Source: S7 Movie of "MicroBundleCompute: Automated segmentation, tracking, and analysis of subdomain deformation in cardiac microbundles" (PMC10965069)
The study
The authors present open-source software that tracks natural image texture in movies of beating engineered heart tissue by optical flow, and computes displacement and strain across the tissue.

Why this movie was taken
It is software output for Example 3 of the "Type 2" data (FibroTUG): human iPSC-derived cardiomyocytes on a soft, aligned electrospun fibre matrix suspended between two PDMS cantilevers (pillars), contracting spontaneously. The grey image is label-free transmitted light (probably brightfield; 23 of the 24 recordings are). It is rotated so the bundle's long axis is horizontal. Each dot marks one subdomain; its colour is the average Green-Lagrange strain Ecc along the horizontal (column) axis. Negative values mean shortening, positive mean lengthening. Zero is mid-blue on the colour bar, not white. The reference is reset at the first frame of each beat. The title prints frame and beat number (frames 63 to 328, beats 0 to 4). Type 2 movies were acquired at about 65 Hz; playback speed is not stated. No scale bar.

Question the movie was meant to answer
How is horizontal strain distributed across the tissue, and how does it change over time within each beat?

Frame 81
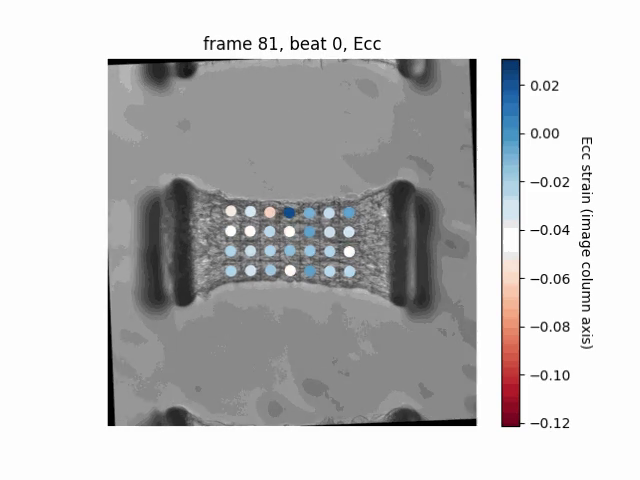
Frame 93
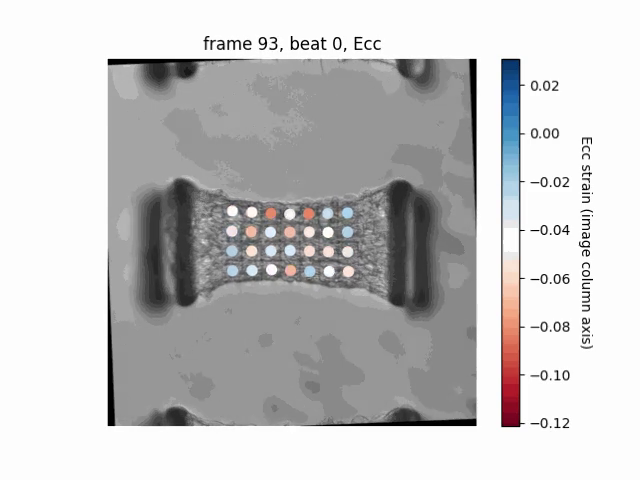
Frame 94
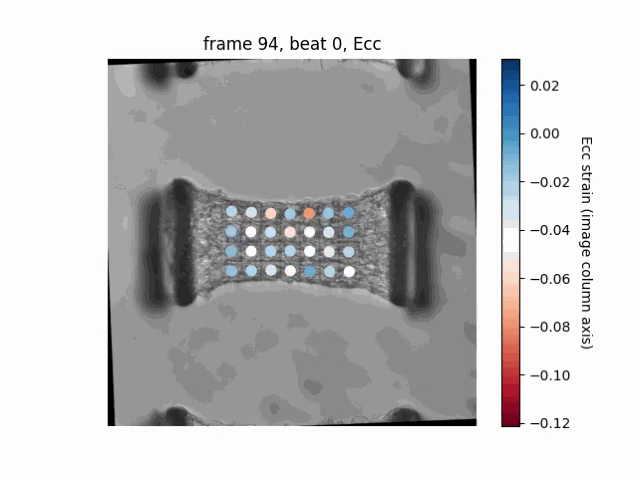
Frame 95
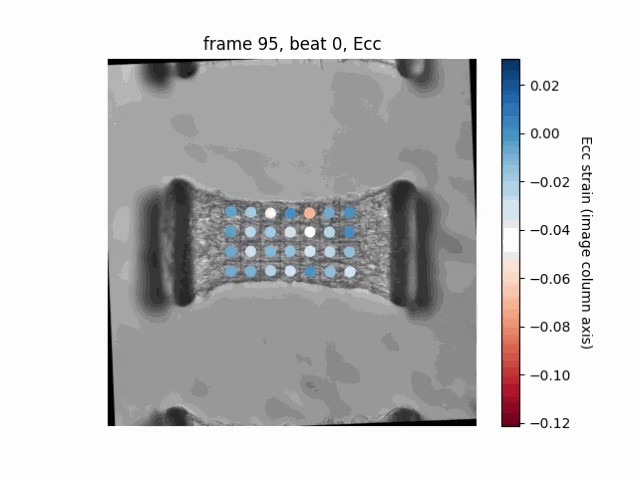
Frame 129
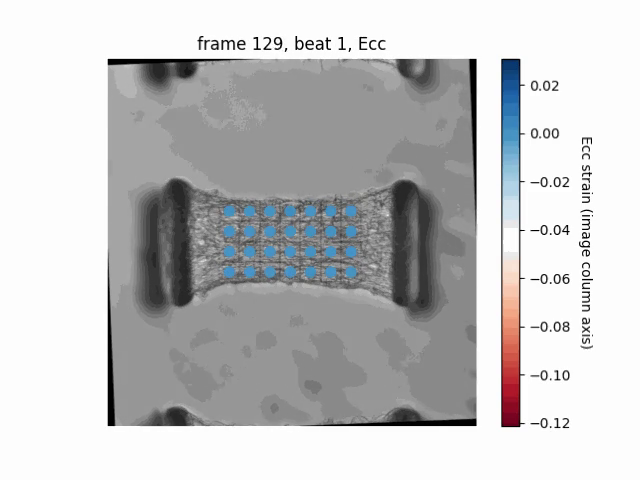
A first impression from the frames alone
A transverse band of cells lags in shortening, but only its upper part also lags in relaxation. Seen: the column is near zero while its neighbours shorten (clock 81, 185, 239). Its upper-edge site later reaches about 8% and still holds about 7% at clock 95 and 6% at clock 255 and 309, when most of the sheet has released. The lowest row of the same column shortens late but releases with the early cells. Inference: the lag spans many frames, too long for ordinary conduction across a small sheet. A local calcium-handling or myofilament difference is likelier, and the split between rows suggests that late activation and slow release have separable causes. A softer or myocyte-poor band that yields only as its neighbours let go remains possible.

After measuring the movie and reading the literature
A late-shortening, late-relaxing patch in engineered heart tissue
In one beating sheet of lab-grown human heart cells, the tracking software shows one column shortening 20 to 50 ms late in every beat, and a patch at its upper edge also letting go about 50 ms late, but the cause cannot be read from this movie.

What could not be shown comes first. The strain here is the software's own. I tried to confirm it from the image; one attempt was contaminated by drawn lines and did not reproduce the late onset, and the masked attempt failed. No voltage, calcium or structural data exist, so every cause is untested.

The movie shows one thin sheet of human stem-cell-derived heart muscle pulling on two posts. I converted the coloured dots back to strain at 28 sites over five beats; the traces match the authors' plots.

Within that limit, the core holds. All 4 sites of the fifth column shorten late, by 1.4 to 3.0 frames (about 20 to 45 ms), and all 8 dot intervals touching that column are late, while no other interval exceeds 0.6 frames. Two of the 4 sites, A5 and B5, also release late; the third hardly does and the lowest releases early. A5 still holds -7.1% at clock 95, when the sheet mean is -2.0%.

Several measurements cut against a tidy story. Row C is not near zero when its neighbours shorten. A4, in the next column, rises latest of all and releases on time. B5 ends each beat at -2.1% and is then reset, which suggests drift. Late release is clear in dot spacing only in row A. The two estimators disagree by up to 3% near this patch.

The best account, at about even odds, is mechanical: a weak or late patch is pulled before it shortens. Four late sites start in the stretching direction, and the largest stretch lies beside the strongest site. But only 3 of 5 pre-stretched sites adjoin a strong row neighbour, and A5 is not one of them. Slower local calcium or myofilament kinetics remain a real rival for A5, although 3 of the 5 latest risers do not release late. Tracking error cannot be excluded. Simple conduction would have to be implausibly slow (inference).

In another soft-matrix tissue 2 of 14 sites are late in both phases, one with pre-stretch; in a Type 1 tissue 0 of 15 are.

The paper plots these curves in Fig 6b and Fig S2_2 and says that peak contractions do not coincide. S1 and S3 were not opened. A later paper from the group quantifies strain asynchrony in 670 tissues, and pre-stretch followed by late shortening is known in asynchronous hearts. What is left is a description of one repeatable patch in one tissue: a new case of a known kind.

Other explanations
1. Slower local calcium or myofilament kinetics (the first reader's choice), about 25%. For: A5 is late in both phases and shortens deeply with weak row neighbours; over 28 sites rise and release lag correlate moderately (r=0.46). Against: 3 of the 5 latest risers (A4, A7, D5) do not release late, so one kinetic change does not fit all. Needs calcium and voltage; not testable here.
2. Tracking error or subdomain averaging as the main cause, about 20%. For: residuals reset each beat, up to about 3% disagreement between estimators, failed independent registration; the authors say strain depends on subdomain size. Against: A5's release lag survives measurement to its own plateau and in dot spacing, and late rise appears in 8 of 8 intervals touching column 5, though these share the same tracking. Repetition over beats does not exclude a fixed texture error. Needs re-tracking of the raw Dryad recording.
3. Conduction delay or block, about 5%. Against: 20-60 ms over one subdomain of roughly 30 um (inference from the recommended 30-40 px and about 0.9 um/px) implies about 0.1 cm/s or less. Needs pacing from each end.
4. Display or splice artefact, below 1%: traces match the authors' plots.

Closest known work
Nearest: PMC10965069 (opened): same tissue, same curves, general statement of temporal heterogeneity. Left as new: only the description of which sites rise late and which of them also release late.
PMC13492994 (opened, passages): same group and platform, 670 tissues; strain peak asynchrony, global synchrony index, pairwise time warping. Same effect at scale; passages read do not separate late rise from late release.
PMC4512705 (opened, passages): pre-stretch then forceful shortening of late-activated heart segments; same motif, whole ventricle, known electrical cause.
PMC13574337 (opened, passages): sarcomere tug-of-war in iPSC cardiomyocytes, largely stochastic between beats; here the pattern is stable over 5 beats, at tissue scale.
PMC6895104 (opened, passages): synchrony and propagation mapping in beating cardiomyocyte tissue.
PMC11653763 (opened, passages): FibroTUG platform; no regional strain lag in passages read.

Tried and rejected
Display or splice artefact: rejected, traces match published curves. Band near zero in all four rows: rejected for row C; late rise in all four rows kept. Release lag as only an unrecovered baseline: rejected for A5, partly accepted for B5. Pre-stretch always beside a strong neighbour: not supported, 3 of 5 sites. Independent registration: first version contaminated and against late onset, masked version failed.

